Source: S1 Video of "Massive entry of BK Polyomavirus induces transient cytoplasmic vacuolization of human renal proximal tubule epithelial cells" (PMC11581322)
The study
The authors add purified BK polyomavirus (Dunlop strain) to cultured primary human renal proximal tubule epithelial cells (RPTECs). They ask whether the virus causes cytoplasmic vacuoles (translucent, membrane-bound compartments) and whether these play any part in the virus replication cycle.

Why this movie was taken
It belongs to a time-lapse series comparing virus doses and mock infection, made to examine how vacuoles and cell death relate. Here the dose is MOI 200 (about 200 infectious units per cell), the highest in the series. Infections were done for 2 hours, then the virus was replaced with fresh medium. Grey is oblique-contrast widefield light microscopy; green is CellTox Green, a DNA dye that cannot cross intact membranes and stains only dead or damaged cells. Single merged panel, 37°C, one image every 30 min, from 3.0 to 96.5 hours post-infection (hpi, printed top left). Scale bar 50 µm.

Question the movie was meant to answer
Do vacuoles appear in the cells, do cells die, and if so, when and where does each happen relative to the other?

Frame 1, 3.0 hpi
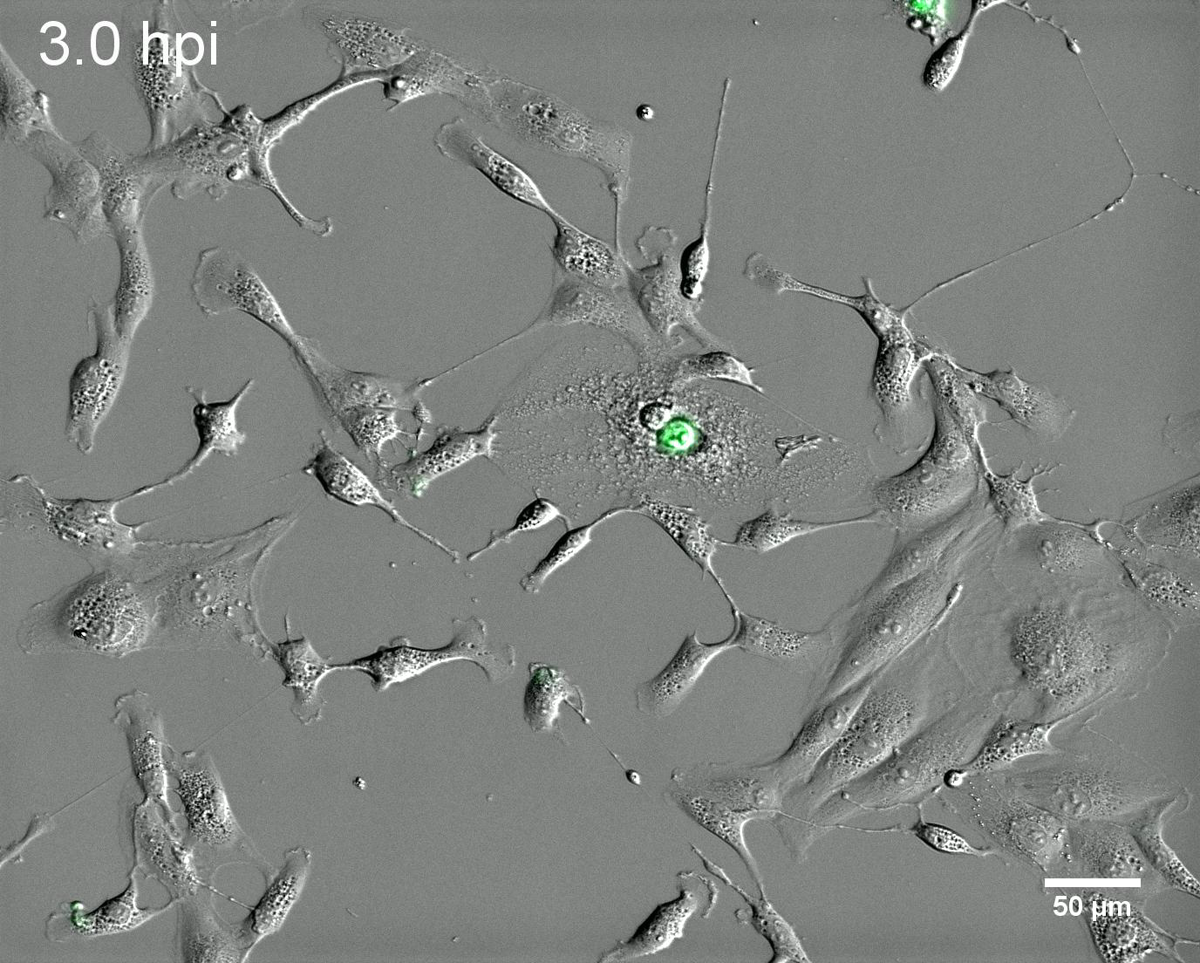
These are primary human proximal tubule cells, the reabsorptive epithelium of the nephron. In the kidney they form a polarised sheet with very active apical endocytosis; here they are sparse, flattened and apparently motile, with ruffled lamellipodia and long thin processes between neighbours.

From other work, BK polyomavirus binds sialylated gangliosides through VP1, is endocytosed and travels to the ER before its genome reaches the nucleus. Early proteins and progeny virions generally take a day or more. At 3 hpi the cells should therefore still be handling incoming particles, and at MOI 200 that load on the endosomal system is heavy. The experiment asks whether this swells compartments into vacuoles, and whether those cells then die.

Many cells already hold clusters of small, round, pit-like compartments around the nucleus, densest in the compact cells. Mock and MOI 10 cells at the same hour show mostly sparse granules, so these are probably early vacuoles forming under the virus load, although some may be the normal endosomes, lysosomes and lipid droplets of this cell type.

Most cells exclude CellTox Green, so their membranes are intact. One strongly stained, condensed body sits over a very large, granular cell, either its own nucleus or a dead cell lying on it. Another lies at the field edge, and the few faint patches are probably debris. This early death probably precedes any effect of viral replication.

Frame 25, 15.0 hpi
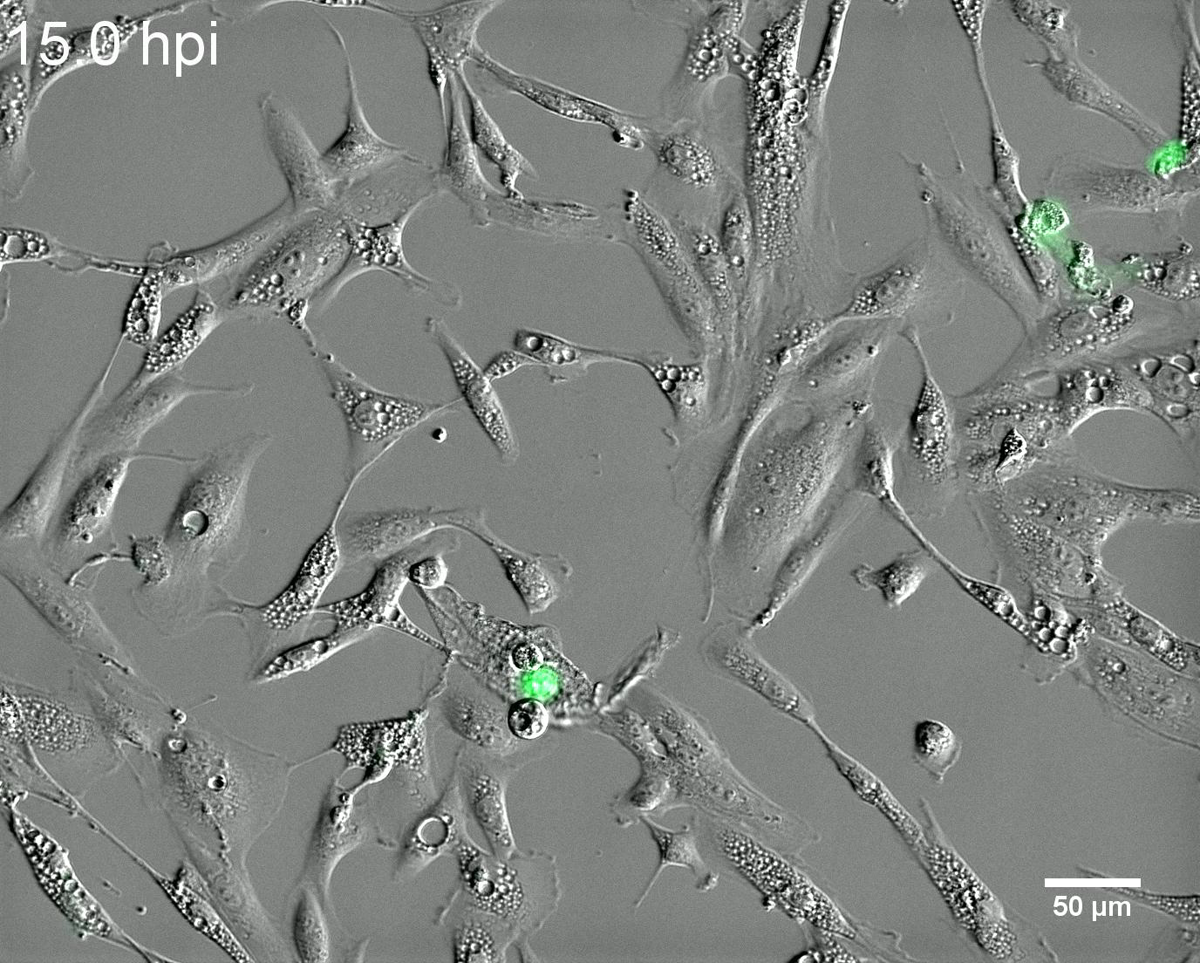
The cells are now clearly vacuolating. Perinuclear compartments that were a few micrometres across at 3 hpi enlarge gradually, with obvious round vacuoles by about 11 hpi; by 15 hpi many cells are packed with them and the largest exceed 10 µm. This growth weakens the idea that they are only resting organelles, and mock and MOI 10 cultures stay almost free of such vacuoles at 15 hpi, so a culture effect is unlikely and the trigger depends on dose. Onset before progeny virions would be expected points to incoming virus, probably through endosomes or lysosomes that fuse and take up water faster than they shed membrane. The related virus SV40 also causes an early, transient vacuolation at high multiplicity, even when UV-inactivated (PMC4807364). Flat neighbours with few vacuoles suggest uneven uptake or susceptibility.

Vacuolation has not meant death: most heavily vacuolated cells exclude CellTox Green, stay spread and keep migrating. Staining remains confined to a few bodies, including one group that has fragmented among vacuolated cells. The large granular cell has contracted and changed shape while carrying its stained body, so that body is more likely an attached or engulfed corpse than its own nucleus.

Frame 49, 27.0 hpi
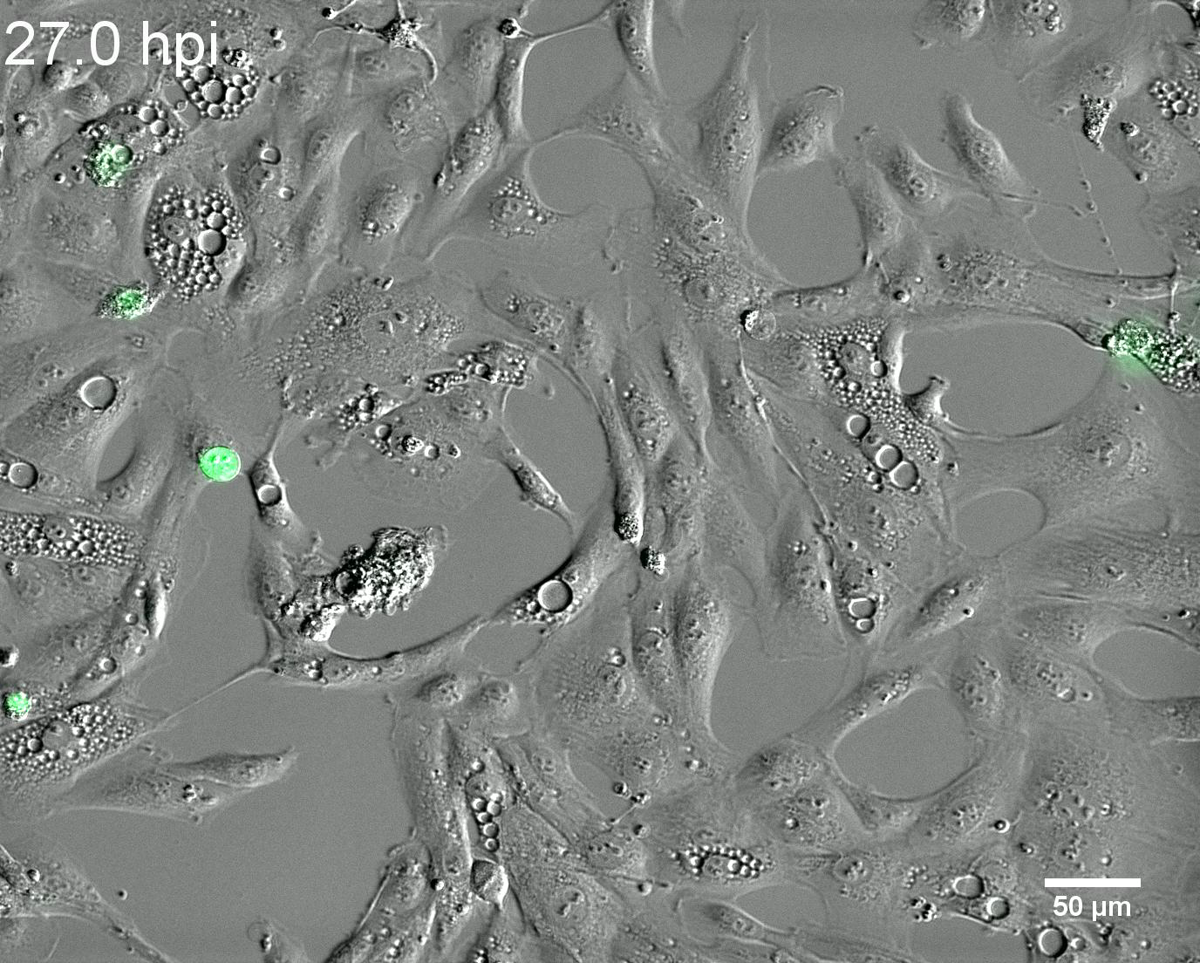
Vacuolation is receding across the population rather than building toward death. Around 15 to 17 hpi most compact cells were packed with vacuoles; by 27 hpi the cells have spread into a denser, flatter sheet, most with only a few small vacuoles and smooth cytoplasm. A minority stay heavily loaded, some with a few large vacuoles up to about 17 µm. Vacuoles probably fuse, then shrink as trapped fluid and membrane are recycled once the initial wave of virus has been processed. Migration or division could also dilute the vacuolated cells, since individual cells cannot be followed surely here. A rise and fall before the time progeny are usually released fits an entry effect.

CellTox Green still marks only scattered bodies, a few on or beside vacuolated cells, while their heavily vacuolated neighbours remain unstained. The large granular cell collapsed into a rough clump by about 17 hpi; its stained body separated by 21 hpi, confirming that the two are separable, though an expelled nucleus is not excluded. The clump stays unstained.

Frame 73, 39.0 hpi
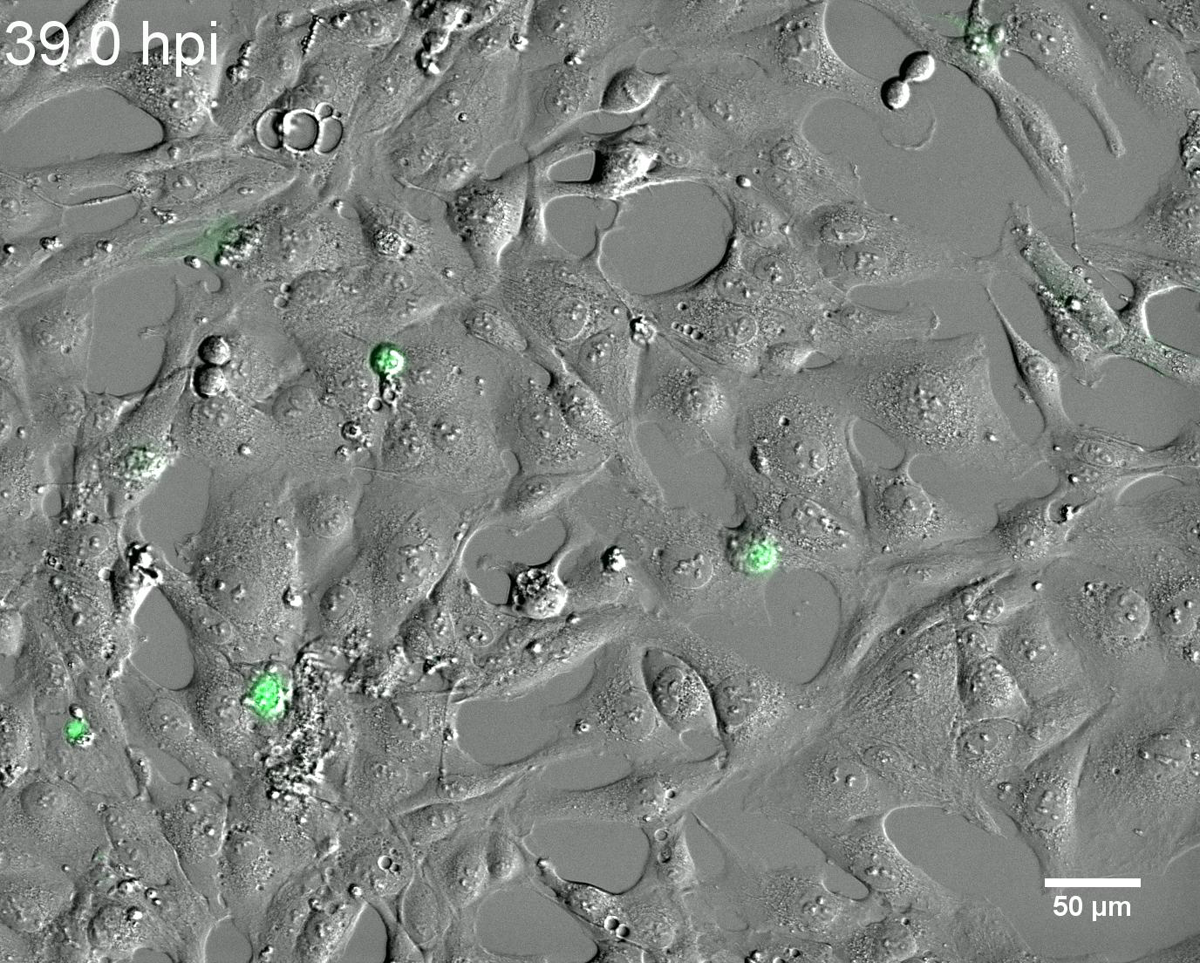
The cells have almost finished clearing their vacuoles, and they are doing so alive. In one cell near the old corpses, a ring of many vacuoles fuses into a few large ones by 33 hpi; these shrink to an angular remnant by 37 hpi and are gone by 39 hpi, without CellTox staining. A neighbour's single vacuole, nearly 20 µm wide at 29 hpi, shrinks the same way and is gone by 37 hpi. Fusion followed by loss of fluid and membrane therefore clears vacuoles within individual cells, although the filling of the sheet by cells with few vacuoles may still dilute the rest. One holdout still carries vacuoles about 20 µm wide and also excludes the dye.

The sheet is otherwise flat and well spread. Two pairs of smooth, unstained spheres look like daughters finishing division, suggesting that some cells still cycle, though respreading is not yet seen. From other work, viral gene expression should be under way by now, without obvious damage here.

Death remains sporadic: a compact cell without obvious vacuoles seems to contract, round up by 37 hpi and stain by 39 hpi. A second new corpse has no clear origin. The collapsed clump disperses over its neighbours, mostly unstained.

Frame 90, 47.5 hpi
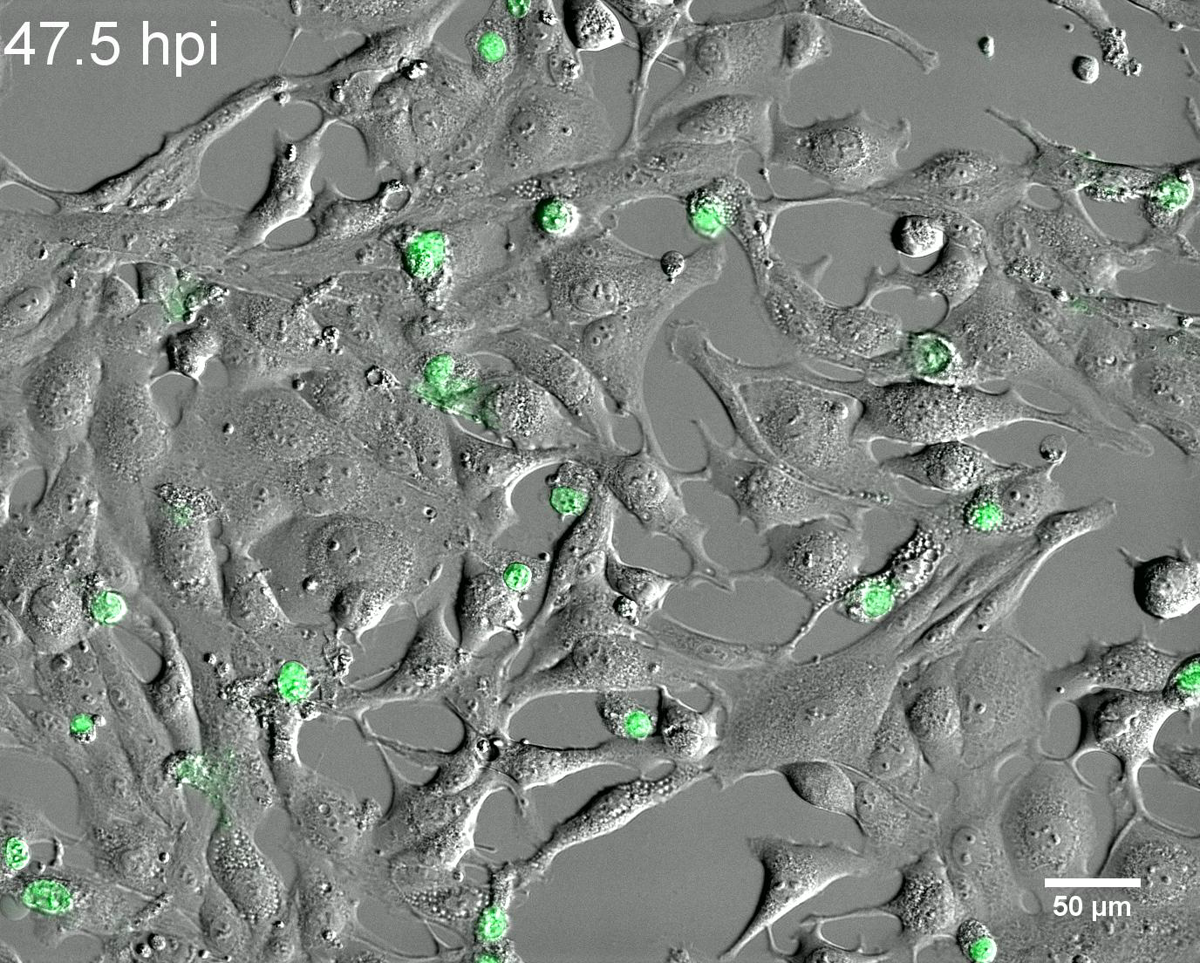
Death has changed from sporadic to widespread, roughly a day after peak vacuolation: strongly CellTox-stained bodies rise from about five to more than twenty. Survivors also pull in and thicken, opening gaps in the sheet.

The sequence differs between cells. One contracts from about 40.5 hpi, becomes a smooth sphere by 43 to 44.5, excludes the dye through 46 and stains by 47.5, so detachment and rounding precede membrane failure by hours. Another, finely granular, stains within about an hour while still partly attached. The last large-vacuole holdout loses its vacuoles by about 46 hpi without evident staining, which argues against vacuole bursting as the trigger.

From other work, late viral transcripts dominate by 48 hpi (PMC11657676), so death probably reflects productive infection. The mock culture keeps no more than a few stained bodies over the same hours, which argues against imaging stress, and at MOI 10, with almost no early vacuoles, death begins to rise at nearly the same time, which argues against delayed toxicity of the early wave. Some contracted cells now carry many tiny vesicles, possibly a second, finer vacuolation or stress before death. Both pairs of presumed daughters were no longer round by 40.5 hpi, consistent with respreading.

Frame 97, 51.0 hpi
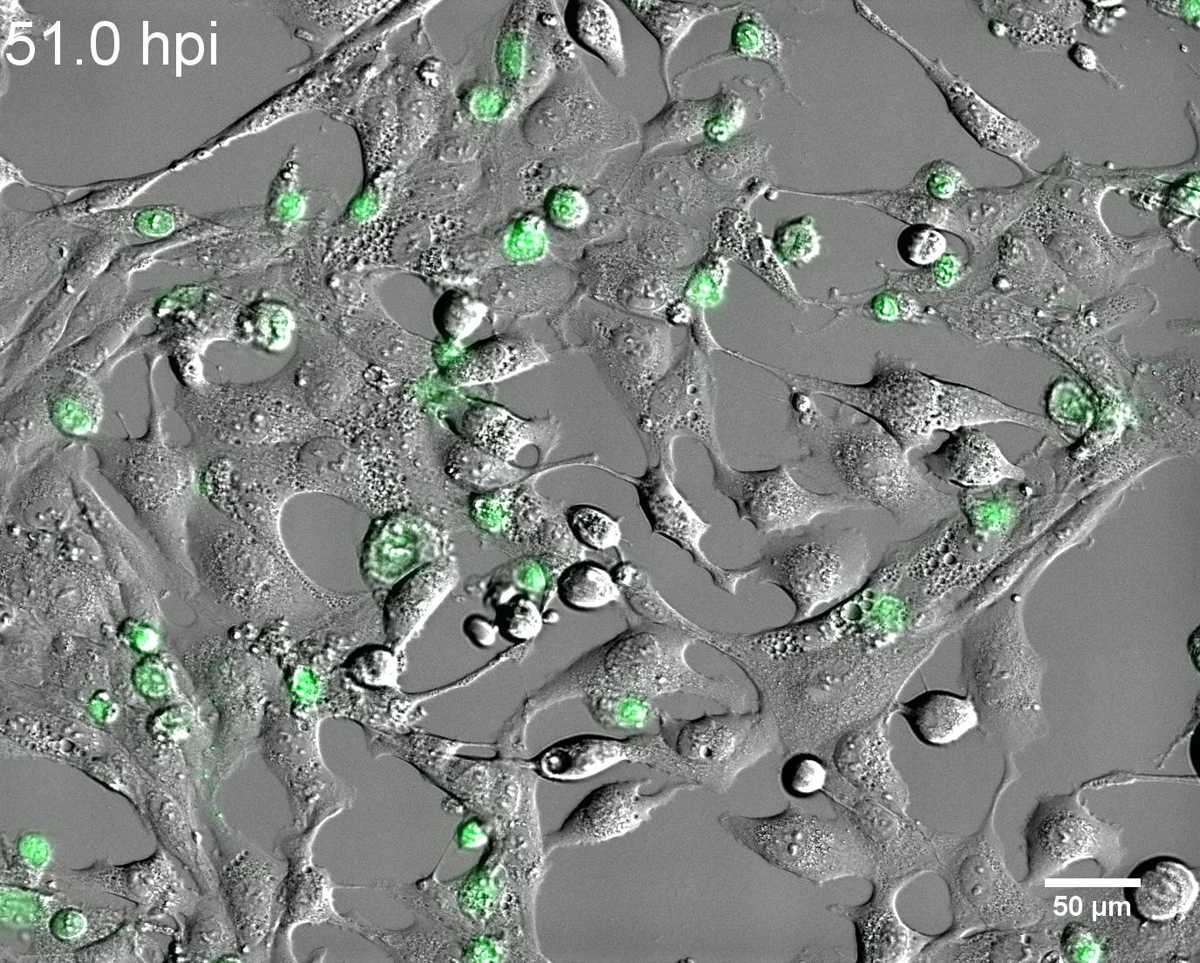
Death keeps spreading, and the cells now show at least two ways of dying. One very broad, flat cell without large vacuoles is spread and unstained at 48 hpi. By 48.5 hpi it has collapsed around a large CellTox-positive nucleus whose internal structure is still visible, so its membrane failed as it retracted, probably a lytic death. Another contracts at 48 hpi, rounds by 48.5, blebs at 49 and stains by 49.5, more like apoptosis followed by secondary necrosis. A third sphere excludes the dye throughout. Stained bodies now number about forty.

The vacuolation suspected earlier now looks real: over about three hours, several flat, attached cells around the corpses develop dense clusters of small vacuoles, mostly without staining, and a strand-like cell flanked by two corpses already holds a honeycomb of vacuoles several micrometres wide at 48 hpi. Progeny released by lysed neighbours may be re-entering through the endosomal route; uptake of debris or late cell stress could look the same. In SV40 infection, released virus binding its ganglioside triggers such late vacuoles (PMC4807364). The two processes now overlap in time, but the flat cell's collapse shows that death does not require large vacuoles at that moment; whether it carried any a day earlier is unknown.

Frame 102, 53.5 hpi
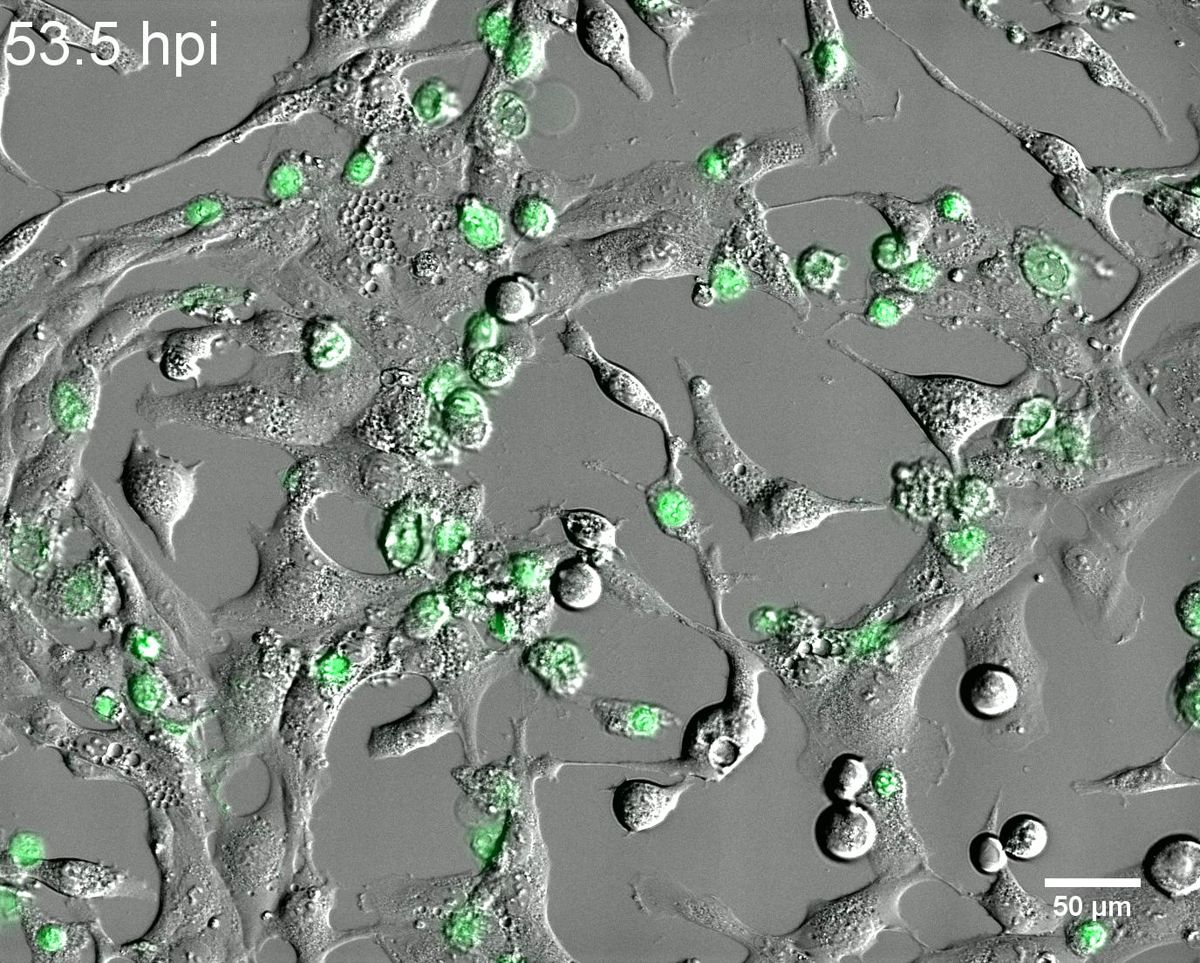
Death continues to thin the culture, with stained bodies rising to about fifty, and both modes recur. In the contracting mode, two spread, granular cells round up, boil with blebs and then take up CellTox Green, all within about 1 to 1.5 h; this fits apoptosis running quickly into membrane failure. In the other, a spindle cell's nucleus stains between 51.0 and 51.5 hpi while the cell stays attached. Another cell exposes a stained nucleus nearly 30 µm long, and one carries a thin, clear membrane balloon beside its nucleus; both suggest lysis. The nuclear size may reflect late viral replication, though flattening could contribute.

Not every sphere is dying: one stays smooth and unstained for two hours, and another becomes a pair within 30 min, either cytokinesis or a large bleb.

The second vacuolation advances in living cells, one now packed with a honeycomb of vacuoles several micrometres wide. Another unstained cell keeps moving with a body inside a large vacuole, possibly engulfed debris.

